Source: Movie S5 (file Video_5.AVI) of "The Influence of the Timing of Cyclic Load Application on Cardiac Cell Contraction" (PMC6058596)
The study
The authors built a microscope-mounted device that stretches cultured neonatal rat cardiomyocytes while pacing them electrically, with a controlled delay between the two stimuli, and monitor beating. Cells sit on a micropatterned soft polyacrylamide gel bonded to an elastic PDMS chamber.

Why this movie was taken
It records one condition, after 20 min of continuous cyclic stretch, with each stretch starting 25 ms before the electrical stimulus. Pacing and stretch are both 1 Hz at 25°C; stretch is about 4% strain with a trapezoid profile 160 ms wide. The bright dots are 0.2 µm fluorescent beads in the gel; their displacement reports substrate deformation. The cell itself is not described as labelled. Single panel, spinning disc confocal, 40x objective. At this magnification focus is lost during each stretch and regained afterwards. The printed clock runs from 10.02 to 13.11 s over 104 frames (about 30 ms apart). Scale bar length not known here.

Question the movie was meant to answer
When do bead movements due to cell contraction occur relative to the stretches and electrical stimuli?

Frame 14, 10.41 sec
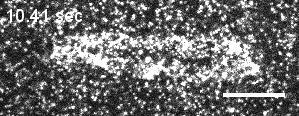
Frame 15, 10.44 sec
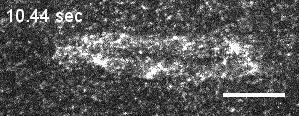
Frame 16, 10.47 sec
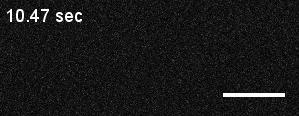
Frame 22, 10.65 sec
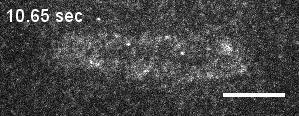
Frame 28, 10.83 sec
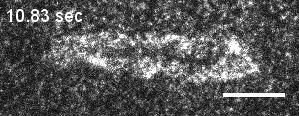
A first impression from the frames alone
Every recorded contraction begins before the stretch and before the pulse that should evoke it. Seen: the ends start inward at about 10.32, 11.28 and 12.35 s while distant gel beads stay sharp and nearly fixed. Field-wide focus fades only at 10.44, 11.43 and 12.42 s, so the pull leads by about 110, 150 and 70 ms. Known: force follows excitation after a delay, so excitation came earlier still. If the pulse follows stretch onset by 25 ms, it cannot have started these beats. The companion recording after 1 min of the same regime, apparently of the same cell, was noted to show no early pull. Inference: after 20 min the cell fires by itself, so its load timing is no longer the one the device imposes. Gain of automaticity, loss of capture, time in culture and a mislabelled delay all remain possible.

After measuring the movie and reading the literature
Stretched heart cells beat ahead of their pacing
In this recording of one rat heart cell after 20 minutes of rhythmic stretching, 3 of 3 beats begin about 0.1 to 0.2 s before the electrical pulse is due, which is the headline result the authors themselves describe and plot.

The movie alone cannot show why the cell beats early: it carries no voltage, no calcium, no pulse trace and no pacing-off period. What it does show is timing. In 3 of 3 cycles of this one cell, both ends are pulled inward before focus is lost to the stretch. First clear departures are at about 10.32, 11.28 and 12.36 s; brightness holds until 10.44, 11.43 and 12.42 s. Leads are about 120, 150 and 60-90 ms at 30 ms sampling. The motion is inward, opposite to what stretch would do, and beads just beyond the ends are dragged along by up to 2 px, so they are not strictly fixed.

The controls mostly agree. What looks like the same cell after 1 min shows no pull before 4 of 4 stretches. Of the other 20-min movies, S3 shows early beats in 3 of 3 cycles and S6 in 11 of 15, two of them by only 0.02 s. That makes 15-17 of 21 cycles over three movies. The 4 ordinary beats in S6 speak against 'every contraction' as a general rule. My automatic rule also missed one early beat in S3 and gave one false call in S2.

Self-initiated beating is the best reading. A hidden stretch of more than 0.1 s is excluded by the measured stretch profile, whose rise takes roughly 60-80 ms; for the short third lead, direction and the S4 control decide. A fixed wrong delay does not fit, because stretches repeat every 0.99 s while onsets do not. Pacing alone is unlikely: Fig. S2B shows 20 min of pacing without stretch, with each contraction after its pulse, in one cell. Whether the cell runs freely or was conditioned by the stretch rhythm remains open. Loss of capture does not hold in S3, where each early beat is followed by a new rise near the pulse.

None of the main claim is new. The paper says that cells contract before both stimuli after 20 min, plots this recording in Fig. 4C, gives a 240 ms lead in the legend, reports the population in Figs 5 and S1, and draws the same inference. My lead over the pulse, about 100-190 ms, is shorter than 240 ms, perhaps because the authors counted the slow foot of the rise. The nearest independent work is probe entrainment described in PMC9541716.

What is left is small: an unplotted third beat, and a slow rise in 2 of 3 beats that Fig. 4C already displays and that S3 and S6 do not share.

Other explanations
1. Stretch starts unseen before focus loss (about 3%). Stretch would carry the ends outward; they move inward, and S4 shows no motion before 4 of 4 focus losses. I earlier argued from nominal motor speed; the measured profile (Fig. 1E) rises more slowly, roughly 60-80 ms. That still excludes a hidden lead above 0.1 s, but not from speed alone for beat 3 (60-90 ms); there direction and S4 carry the argument.
2. Focus or drift artefact (under 2%). Brightness flat and most correlations 0.9 or better at onset. Left-end correlation falls to 0.6-0.8 late in the rise, so its late sizes are less certain.
3. Mislabelled or slipped delay (about 7%). Stretch repeats at exactly 0.99 s while onsets are about 0.96 and 1.08 s apart. In S6 the 4 unshifted beats all reach 20% of peak at the same 0.04 s after the labelled pulse, so labels hold there. Not checkable in S5.
4. Mechanical conditioning or entrainment instead of free running (about 25%, overlaps the main explanation). Three beats cannot separate them.
5. Culture time or pacing alone (about 8%). Fig. S2B shows 20 min of pacing without stretch with each of 3 contractions after its pulse: one representative cell. Perpendicular stretch shifts under 7% of contractions, n=6 cells.

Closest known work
PMC6058596 (source; opened): same movie, same finding, same inference. Nothing of the main claim is left as new.
PMC9541716 (opened at passages): stretch and spontaneous activity in murine cultures; describes Nitsan 2016, where an oscillating probe entrains isolated cardiomyocytes with a rate memory of up to 1 h. Same: mechanical rhythm changes later spontaneous beating. Differs: no lead over an electrical pulse.
PMC5797104 (abstract only): theory of entrained and bursting beating under a probe.
PMC7179564, PMC7432954 (abstracts only): stretch and calcium sparks or asynchronous release; candidate mechanism only.
PMC6441679: tried, not available.

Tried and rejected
Stretch-onset motion, drift and focus as sources of the pull. One-end-first spread as a sign of a calcium wave: the left end moves further (+7.5 against -3.2 px at 11.40), but both depart within a frame at 30 ms sampling. Fits during refocus were discarded: displacements hit the search limit and correlations fell to 0.3-0.8. Single-frame spikes at refocus in S6 ignored as fit failures. The automatic early-beat rule is imperfect: it missed 1 real early beat in S3 and gave 1 false call in S2. Eight searches found no independent repeat of early beating under combined pacing and stretch.

